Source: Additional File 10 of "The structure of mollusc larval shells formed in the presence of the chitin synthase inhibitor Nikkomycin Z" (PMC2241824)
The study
The authors rear larvae of the marine bivalve Mytilus galloprovincialis in artificial seawater at 18°C, with or without NikkomycinZ, a competitive inhibitor of chitin synthase, and examine shell formation by video microscopy, polarized light and scanning electron microscopy.

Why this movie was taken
It belongs to a series (Additional Files 5 to 10) documenting animals of increasing age reared without the inhibitor, to check the culture conditions and provide a reference for treated animals. These animals are 36 days old, counted from fertilization (day zero). They are alive; no fluorescent marker or stain is described, so colours do not report a specific molecule. Single panel, transmitted light, inverted microscope with a 20× objective and colour video camera, recorded on S-VHS tape and digitized. No clock or scale bar is printed, and frame interval and playback speed are not stated. Structures are not labelled in the frames.

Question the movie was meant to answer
What do untreated animals of this age look like, how do they behave, and what developmental stage have they reached?

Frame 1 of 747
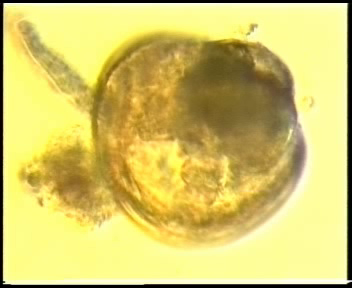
This is a living mussel late in larval life, with its soft body enclosed by two hinged calcified valves. The mantle epithelium lines the valves and secretes new shell at their free margin, where in bivalves chitin and proteins form the organic framework for mineral. Nikkomycin Z would block chitin synthesis; this animal never received it, so it shows what normal shell-making and the muscles and organs attached to the shell can achieve by day 36.

The animal is gaping slightly and has pushed its foot far out between the valves as a long, tapering, finger-like process. A foot this long fits a pediveliger or a just-settled postlarva, stages that probe surfaces, crawl and attach by byssus. The valves are rounded and overlap slightly out of register, with the probable umbo and hinge opposite the foot. Without stain, contrast comes from absorption and scattering: the dense mass toward the hinge is probably the digestive gland, while paler, thinner tissue lies toward the margin.

The granular clump beside the foot could be debris, food or faecal material, perhaps caught on mucus or byssus; I cannot identify it as a velum. Whether the foot is actively searching, and whether cilia are beating, needs later frames.

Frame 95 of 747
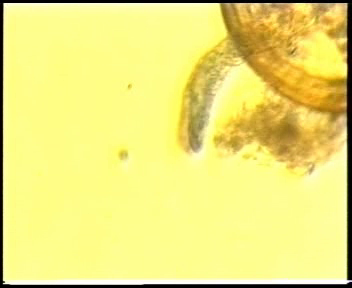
The postlarva or pediveliger is using its foot as a working limb: the long process, nearly straight before, now curves back beside the granular clump. A mussel foot is a muscular hydrostat, so the bend probably comes from longitudinal muscle shortening along its inner side while fluid and other muscles keep it extended, all under neural control.

While the foot stayed out, the whole animal turned and rolled, swinging foot, hinge and clump around together and bringing the rounded umbo clearly into profile, which supports the earlier hinge placement. The foot may have gripped the glass and levered the shell around, as in crawling, but its tip was mostly out of view, so anchorage is unproven. The later abrupt shift, with heavy blur, is most likely the stage being moved to follow the foot.

The clump travels with the shell, so it is attached, perhaps by mucus or byssus, rather than merely lying nearby.

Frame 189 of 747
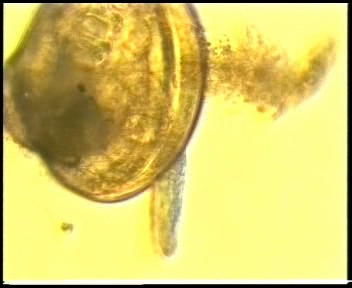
The animal is pairing foot strokes with turns of the shell, much as a crawling pediveliger or young postlarva does. The foot first lengthens into a long arch beside the clump, its tip in view and apparently free, and then reaches out of view. While the tip is hidden, the shell pivots through roughly 80°, rolls until the far margin shows and shifts toward the foot, which at first keeps nearly the same heading; the attached clump swings around with the valves. As the foot then shortens to a stub, the shell is still rolling and moves by about a tenth of its length relative to a nearby particle. While the foot extends again, the shell keeps its place.

That order fits a power stroke followed by recovery. It strengthens the idea that the tip gripped, probably by mucus and cilia, while pedal muscles hauled the shell, though the grip itself is unseen. In oyster pediveligers, adhesive secreted at the foot tip holds the larva during crawling [PMC6193008]. Retractors probably shorten the foot; muscles squeezing a nearly constant volume, perhaps helped by blood pressure, would lengthen it again.

A small dark spot beside the probable digestive gland now shows sharply. It could be the pigmented eyespot of a mussel pediveliger, but a pigment granule or gut content remains possible.

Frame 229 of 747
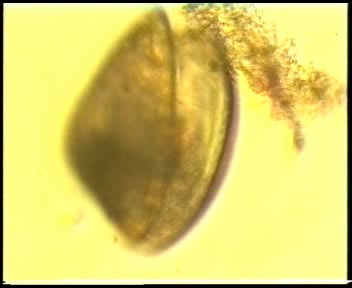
The animal goes from probing with its foot to tilting its own shell. The foot first swings toward the clump and back while the valves turn only slightly, so muscles on its opposite sides are probably shortening in turn as it searches for a hold. It then curls back under the shell, and in quick succession the valves roll up from lying nearly flat until both margins are seen obliquely. A nearby particle scarcely shifts, so the animal itself rolled.

This order fits a foot planted beneath the shell and pedal retractors hauling the valves upright over it. The foot is now out of sight, either tucked underneath or withdrawn, so the grip remains inferred. A clear slit between the margins during the roll shows the valves stayed ajar, with the adductors not fully closing them.

A fainter second spot appears beside the dark one, and both move with the body. They could be paired eyespots seen through the animal, but pigment or gut granules remain possible.

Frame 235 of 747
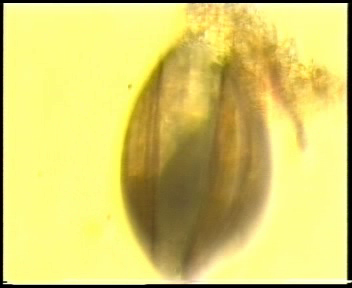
The animal completes its roll and now stands almost on edge, with its gape facing the viewer: the two margins, oblique before, frame a broad space with soft tissue between them. Most of the turn comes in one brief jerk and then slows, as a burst of pedal retractor shortening could produce, though skipped video frames could exaggerate the speed. An inverted microscope looks up through the dish floor, so if the animal rests on that floor, its opening faces the glass and its umbo points away, the usual crawling posture of a young bivalve.

The gap looks wider mainly because of the new angle, so I cannot say the adductors relaxed further. The smooth grey mass between the margins may be the digestive gland seen end-on or the tucked foot; no foot tip or grip is visible.

The clump barely shifts while the shell rolls beneath it, so the earlier idea of attachment needs softening: any link must be flexible or local.

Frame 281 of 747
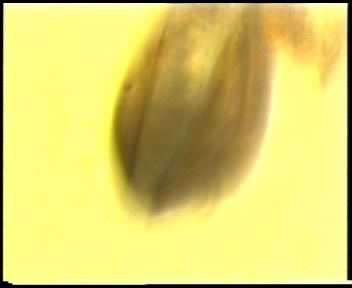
The animal first rests on edge, then starts another turn, slowly at first and faster at the end. The initial displacement carries the clump and a blurred background particle along too, so it is probably a stage shift. The valves then hold nearly still before their pointed end swings one way while the clump swings the other, as if shell and clump pivot together; this again favours attachment. One valve shows slightly more of its outer face, so some roll accompanies the pivot. Pedal muscles pulling on a hidden foothold could do this, but no foot is visible.

The valves stay ajar throughout, so the adductors are not clamping shut. Faint cross-lines between them near the pointed end could be larval hinge teeth or soft-tissue folds. The grey mass loses its sharp edge as focus changes, so I cannot infer tissue movement.

One small mark stays fixed in view through the shift and is probably optical dirt. It is separate from the particle I used earlier as a reference, which travels with the stage.

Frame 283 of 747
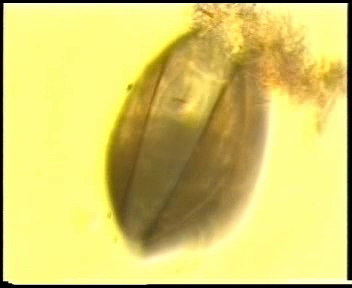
The animal itself probably does little here: it stays on edge with its valves ajar. Shell and clump shift together by almost the same amount, and the focus sharpens at once, so the displacement is best read as the operator recentring and refocusing, not as a foot stroke. The small mark that stays put while everything else shifts is therefore optical dirt.

The sharper view does show how the animal is arranged. Both shell margins are crisp, and the soft tissue between them divides into a dense, smooth part toward the pointed end and a paler, folded part toward the clump, perhaps mantle edge, foot base or developing gill. The clump is finely tufted and overlaps the far end of the gape in nearly the same focal plane, as detritus held by mucus or byssus might.

One oblique line I placed between the valves lies on one valve's face, so it is more likely a growth line or shell ridge than hinge teeth.

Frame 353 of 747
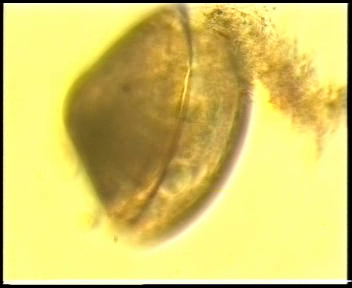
The animal gives up its on-edge posture and rolls back toward one side. The valves first pivot briskly by about 14°, then rest, then roll quickly, and the turn slows as one valve's outer face and the umbo come into view. Pedal retractors pulling against a hidden foothold could do this, but the shell might equally topple as a hold slackens; no foot is visible. During the pivot the clump and a short dark line seen against the animal shift together by the same amount, so that part is probably the stage. Neither moves during the roll, so the roll is the animal's own and any link between clump and shell is flexible.

The new angle helps with the anatomy. The smooth grey mass leaves the gape, and a broad dark zone lies under the valve nearer the umbo, which favours the digestive gland seen end-on over a tucked foot. Paler, folded tissue now lines the far valve, probably mantle and perhaps gill. A small dark spot under the near valve may be the suspected eyespot. Because the umbo emerges to one side, the "pointed end" is an end of the gape, not the hinge, which weakens my hinge-teeth idea further.

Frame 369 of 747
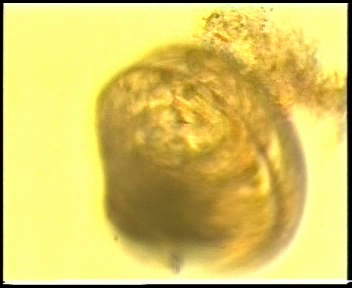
The animal keeps rolling off its edge toward its side, and now it also pivots, carrying the umbo and the dark digestive-gland region around together. The near valve turns toward the viewer at first, then the pivot continues fairly steadily while the clump shifts only slightly. A sustained turn like this fits pedal muscles working against a hidden foothold better than a simple topple, though no foot is visible. A fuzzy particle beside the shell travels around with it, so it is probably stuck there; the small fixed mark stays put, confirming optical dirt.

The flatter view and changed focus reveal bright, folded tissue beyond the dense digestive gland, perhaps mantle, gill or the contracted foot. Its changing texture could be focus, so I cannot infer contraction or ciliary beating. The short dark line over it hardly moves as the shell turns, but it did shift with the clump when the animal was recentred, so it is not optical dirt. It probably lies on the dish beneath the animal, or in a part of the foot held against it; either way it shows the shell turning while the stage stands still. I cannot trace the suspected eyespot reliably. The two margins remain offset, partly from tilt, with no sign of the valves clamping shut.

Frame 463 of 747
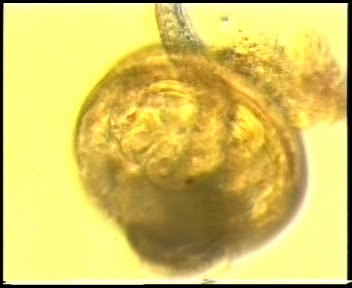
The animal goes back to probing before its turn is over. The foot's rounded tip slides out past the valve margin beside the clump while the shell is still pivoting, so during roughly the last 20° of the turn the tip is in view and looks free; that part is either a topple or is driven by some other part of the foot. The foot then tucks back behind the valve margin and curls along it. It next extends as a blunt rod, swings away from the shell edge and lengthens until its tip leaves view. The swing probably comes from muscle shortening on one side, and the lengthening from squeezing at nearly constant volume. The tip looks free through the early reach, so it seems to be searching rather than holding. Valves and clump shift together meanwhile, more likely stage movement than traction.

The foot's base can be followed under the translucent valve, while the bright folded tissue remains in place. That tissue is therefore not mainly the contracted foot, as I had allowed; mantle or developing gill fits better, and in oyster pediveligers rudimentary gills surround the foot [PMC6193008]. The dark spot sharpens again at the digestive gland's edge, strengthening the eyespot reading, although focus governs its visibility. Foot and probable eyespot together suit a pediveliger or early postlarva.

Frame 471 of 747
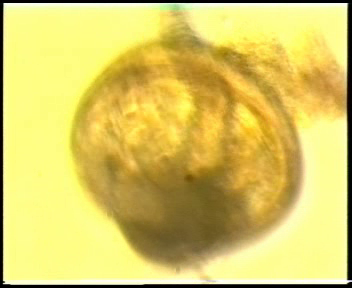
The animal keeps searching with its extended foot while its shell stays almost still. The foot leans steadily toward the clump, with its largest shift just before the focus changes, and then appears back near its starting line. Longitudinal muscles on opposite sides probably shorten in turn to produce this sway. The valves shift only slightly, and the visible part of the foot swings freely, so there is no sign of traction in this brief stroke. The tip remains out of view, and the final blur makes the return less certain than the outward swing.

The refocusing also helps with depth. The dark spot stays distinct at the digestive gland's edge while the bright folds of probable mantle or gill lose detail, so spot and folds probably lie at different levels. That fits a compact pigmented eyespot but does not exclude a gut granule. Fine parallel lines now appear inside the margin near the clump; gill filaments, muscle fibres or shell growth lines could each explain them.

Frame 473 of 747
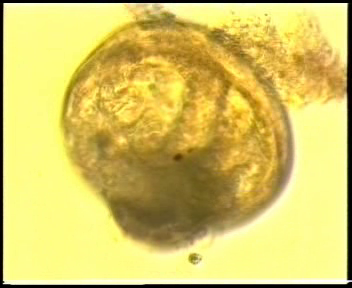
The animal still has its foot out and its valves ajar, but no particular stroke can be read here. Shell, foot base and focus all change within a single frame step and then hold, too abruptly for muscle, so this is best read as recentring and refocusing, perhaps with a gap in the recording. The foot now leans away from the clump rather than toward it, and the clump has shifted less than the shell. Some real foot swing and shell movement may therefore lie hidden in the jump.

The sharper view shows a smaller, fainter dark spot beside the main one at the digestive gland's edge, as seen earlier. In mussel pediveligers an eyespot lies on each side near the gill base, so this could be the second one seen through the body; a stray pigment granule remains possible. Because the bright folds of probable mantle or gill are now crisp together with the main spot, my inference that they lie at different depths is weakened.

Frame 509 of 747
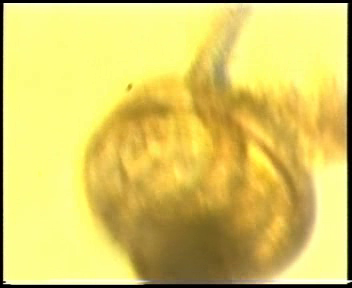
The animal keeps probing with its foot, this time with a recoil and a fresh reach. The foot sways upright and back again, then shortens and folds toward the clump into a blunt hook, before straightening and lengthening until it leaves view. Longitudinal muscles, stronger on the clump side, probably pull it down and fold it; transverse and circular muscles squeezing a nearly constant volume would extend it again. A faint hair-like fringe at the hooked end could be the cilia expected on a mussel foot, but mucus or byssus would look similar.

Shell, clump and a nearby particle drift together, and the last shift blurs everything, so stage movement is likelier than traction. The shell does tilt a little: a wider strip of one valve, with fine arcs that may be growth lines, shows past the other margin.

The probable eyespot fades while the bright folds stay fairly crisp, which again favours different depths, though the tilt may contribute.

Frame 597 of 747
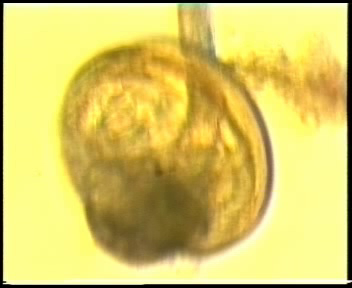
The animal runs a series of foot cycles, with the tip in view for much of it. The foot sways away from the clump, withdraws to a stub and extends as a straight blunt rod. It then arches over to the clump side, shortens there, lengthens again and repeats the arch. Finally it swings upright, withdraws to a second stub and springs out beyond view. The rounded tip looks free during the early sways, so antagonistic longitudinal muscles are probably steering a search, with the whole foot shortened and re-extended between tries.

During the first arch and shortening the shell advances toward the tip and gains on the clump; by the end of the arching it has moved about 15% of its length closer. It also tilts, showing more of the far margin. Brief traction by a foot holding near the clump is possible, though tilt contributes to the shift. Shell and clump otherwise move up together, as stage recentring would carry them, and the last withdrawal to a stub hardly moves the shell.

The tilt exposes the foot's root beneath the translucent valve, broadening into the visceral mass, where pedal retractors would be expected. The probable eyespot reappears between this root and the digestive gland. It is sharp at the same time as the bright folds, so my repeated inference of different depths is unreliable; tilt may govern its visibility.

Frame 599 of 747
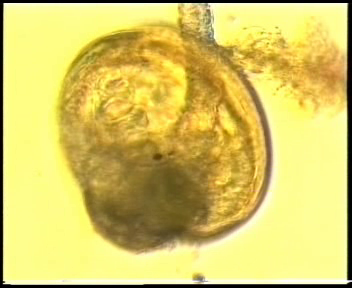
The animal makes no new stroke that I can resolve: its foot stays extended out of view and its valves stay ajar. Shell, spots and clump shift together by nearly the same amount, as expected from the tail end of the operator's recentring rather than traction, and motion blur clears as the shift stops.

The sharper view shows the organs that support this behaviour. The probable eyespot is a compact, dark oval at the edge of the digestive gland, with a smaller, fainter companion beside it. That fits one eyespot seen directly and its partner through the body, though stray pigment remains possible. Rounded loops stand out in the bright tissue beside the foot's root, and developing gill filaments or mantle folds could give that pattern. The foot's surface looks finely wrinkled, perhaps from its epithelium or cilia, but no beating can be read. The foot, probable eyespots and possible gill together favour a pediveliger or early postlarva.

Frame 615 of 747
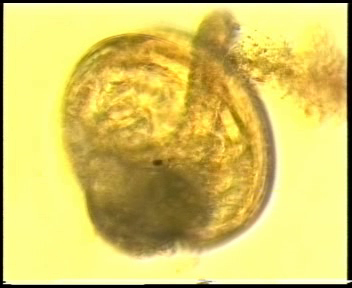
The animal has pulled in its foot, ending another reach. For most of the interval the foot stays extended with its tip out of view. It then shortens abruptly to a blunt, rounded stub leaning toward the clump and holds there. The shell scarcely moves during the shortening, so the foot was probably free or had released its hold; an anchored foot would have dragged the valves toward its tip. The pedal retractors and the foot's own longitudinal muscles probably did this together. The stub looks somewhat thicker than the extended rod, as expected at nearly constant volume. The tip is blurred while the probable eyespot stays distinct, so the foot may also be bending out of the focal plane, which would exaggerate the shortening.

Beneath the translucent valve, the foot's root now reads as a continuous column from the visceral mass to the gape. The rounded loops and fainter second spot were lost earlier, at an abrupt shift in position and focus, so their loss says nothing about gill movement or eyespot identity.

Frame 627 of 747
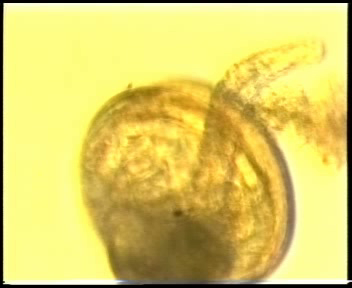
The animal launches a new reach: the foot first folds a little lower over the clump, then springs out into a curved finger along the clump's near side and holds that arch with its blunt tip in view. The extension is fast, with the tip still blurred at first, while the shell barely moves. This supports a free, searching foot rather than one pushing or pulling on a hold.

Transverse and circular muscles probably squeeze it longer while the longitudinal muscles on the clump side stay shorter, keeping the bend. The extended foot is narrower and more translucent than the dense stub, as expected when a nearly constant volume is stretched, though focus adds to the contrast.

Shell, foot and clump later shift largely together, so recentring is likelier than crawling. The foot tip lags slightly at the end, leaving small real movement possible. The fainter companion spot reappears beside the probable eyespot, then fades as the image softens, so its visibility follows focus rather than physiology.

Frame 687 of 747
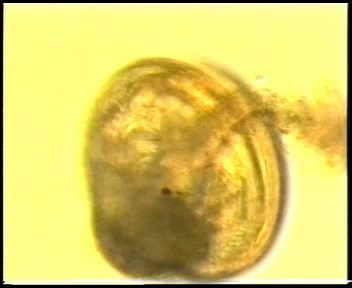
The animal runs one more free foot cycle and then takes the foot out of sight, and this time the shell moves as well. The arched foot first swings upright, shortens quickly to a dense stub and springs out again until its tip leaves view. Longitudinal muscles probably pull it in, and muscles squeezing a nearly constant volume push it out; the shell meanwhile keeps its place relative to the clump to within a few percent of its length, as expected of a foot with no hold. The foot then sways, bends back over the clump with its tip blurred, and soon no free foot can be seen. Its root now slants under the translucent valve toward the clump instead of standing upright, so the foot may be pressed down there rather than fully withdrawn.

The shell hardly moves until the free foot vanishes. It then advances in the gape direction, by about an eighth of its length relative to the clump, and rolls: the tapered hinge side looks broader and the far valve's margin emerges. The clump stays almost in place, so stage movement alone cannot explain this. Pedal retractors hauling on a hidden foothold, perhaps at the clump, would fit; in mussels the posterior ones attach near the hinge [PMC4282732]. A turn caused by withdrawal alone remains possible.

The rounded loops sharpen before the roll and are lost during it, probably through changing angle and focus rather than gill contraction.

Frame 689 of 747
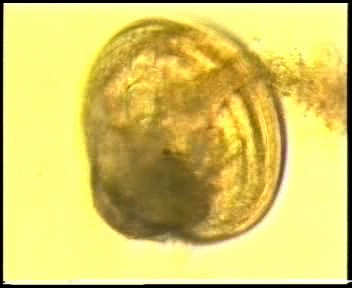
The animal makes no new movement that I can resolve: its foot stays in, its valves show the same roll, and any pull on a foothold has paused. Shell, probable eyespot and clump all jump by nearly the same amount within one frame step, so the operator has recentred the animal; this is not traction.

The recentring brings the probable umbo and hinge side fully into view. The dense digestive gland lies just beneath it, and the outline there has a shallow notch between two rounded shoulders. The umbones of the two valves, seen obliquely after the roll, could give this shape, but so could overlapping valve edges. Fine tufts at the notch may be detritus or frayed periostracum; no beating shows that they are cilia.

The foot's probable root still slants toward the place where the clump meets the gape, consistent with a hidden foothold there but not proving one. The probable eyespot and its fainter companion stay in place relative to the gland, although the main spot softens as focus changes.

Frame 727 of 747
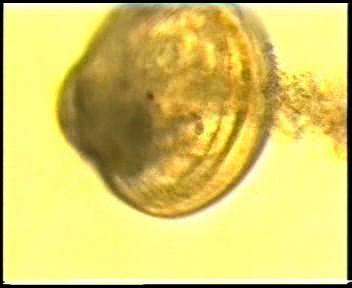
The animal swings its shell around its gape, probably with the foot holding on out of sight. It first stays almost still, with only a slight tilt and refocus, then pivots quickly: the umbo and digestive gland sweep through a large arc while the clump shifts only a little, the opposite way. The gape margin thus slides past the clump until the clump lies nearly opposite the umbo. Unequal shortening of the pedal retractors against a foothold near the clump could do this. No free foot or grip is visible, though, and simultaneous stage movement could account for part of the displacement.

The turn corrects my reading of the notch as lying between two umbones: it is the concave flank between one prominent umbo and the valve's rounded shoulder, and a similar flank now shows on the umbo's other side. The probable eyespot keeps its place beside the digestive gland throughout, as an organ fixed in the body should. The bright loops sharpen during the pause and blur in the turn, so no gill movement can be inferred.

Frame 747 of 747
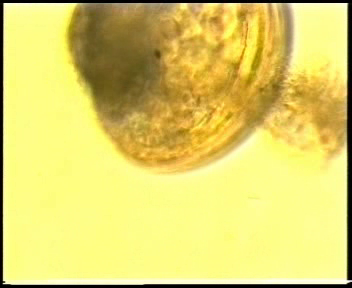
The animal keeps swinging its shell past the clump, then stops. After a slow start the digestive gland, probable eyespot and gape margin sweep quickly in the same direction as before, while the clump and a faint particle scarcely move, so this is the animal's own movement. The foot is hidden; pedal retractors pulling on a foothold near the clump remain the likeliest cause. The shell also rolls: the umbo loses its sharp profile, and a bright strip opens near the gape margin, probably a gap between the valve edges or beside the mantle, seen at a new angle. At the end shell, clump and particle shift back together slightly, which is probably the stage.

Over the whole movie the foot reaches, bends, withdraws and apparently hauls the shell, and no velum is recognizable. With the probable eyespot, this fits a late pediveliger or early postlarva, whose normally formed, hinged valves withstand the pull of these muscles. Byssal attachment remains unproven.

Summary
The animal is a young mussel that works its shell with a muscular foot. Its foot, probably a hydrostat, is lengthened by muscles squeezing a nearly constant volume and bent by longitudinal muscles. Pedal retractors would pull the shell toward any foothold. With the foot extended, the shell turned by about 55° (1–61) and, with the tip out of view, by roughly 80° with a roll (127–163); it was still moving as the foot shortened, then held still while the foot re-extended by 189. By 229 the foot had curled out of sight and the valves rolled up, standing on edge around 235–283. The animal pivoted, rested and rolled back toward its side by 369, and the foot re-emerged from 371. It then swayed, folded, shortened to a stub and reached again several times (stubs around 525, 593, 615 and 641), often with a free tip, so this was mainly searching. After the foot vanished near the clump (675), the shell advanced and rolled (by 687) and swung past the granular clump (689–747), as if hauled on a hidden foothold. Grip was never seen, and several jumps (for example 283, 473, 689) were probably recentring. The valves stayed ajar whenever the gape was visible. Frames give order only; real durations are unknown.

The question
The movie answers partly. Appearance and behaviour are clear for this one animal: it has two rounded, hinged, translucent valves, a dense probable digestive gland below the umbo, and a long foot that probes while the shell rolls and pivots (frames 1, 229–235, 463–673, 687–747). Stage is less certain. The active foot, probable eyespot (471, 599, 615, 747) and possible gill folds, with no recognizable velum, favour a late pediveliger or early postlarva. In the companion movie of 31-day animals a spread velum is an unmistakable ciliated fringe, and nothing like it appears here. A velum could be retracted, and neither byssus nor completed metamorphosis is shown. Grossly normal form and vigorous movement suggest adequate culture conditions, but one animal cannot show what is typical, and no treated animal appears for comparison.

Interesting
1. The dark spot keeps its place at the digestive gland's edge through turns (471, 615, 747), sometimes with a fainter companion (473, 599). They may be paired eyespots, retained at this age; bivalve larvae form such a pair by the late veliger or early pediveliger, one at each gill bar [PMC10982516]. I am fairly confident of the main spot, less of the pair. Focal series, opsin staining and responses to directional light would test this.

2. The clump stays near the gape and sometimes turns with the shell, yet the shell also rolls and swings past it (235, 687–747). It may be detritus on mucus or byssus, serving as a flexible tether or foothold. Confidence is low. Byssal-protein staining, gentle removal of the clump and side-view filming would help.

3. Large shell turns come while the foot tip is out of view or hidden (much of 1–61, 127–163, 229–235, 687–747), whereas withdrawals of a foot seen to be free (615, 641) barely move the shell. This suggests traction needs a foothold, with moderate confidence. One exception is that the last 20° or so of the turn at 371–381 continues with the foot tip visible and apparently free, so toppling also plays a part. Filming from below with tracer beads and a fixed stage reference, on adhesive and non-adhesive surfaces, would separate hauling from toppling and stage movement.

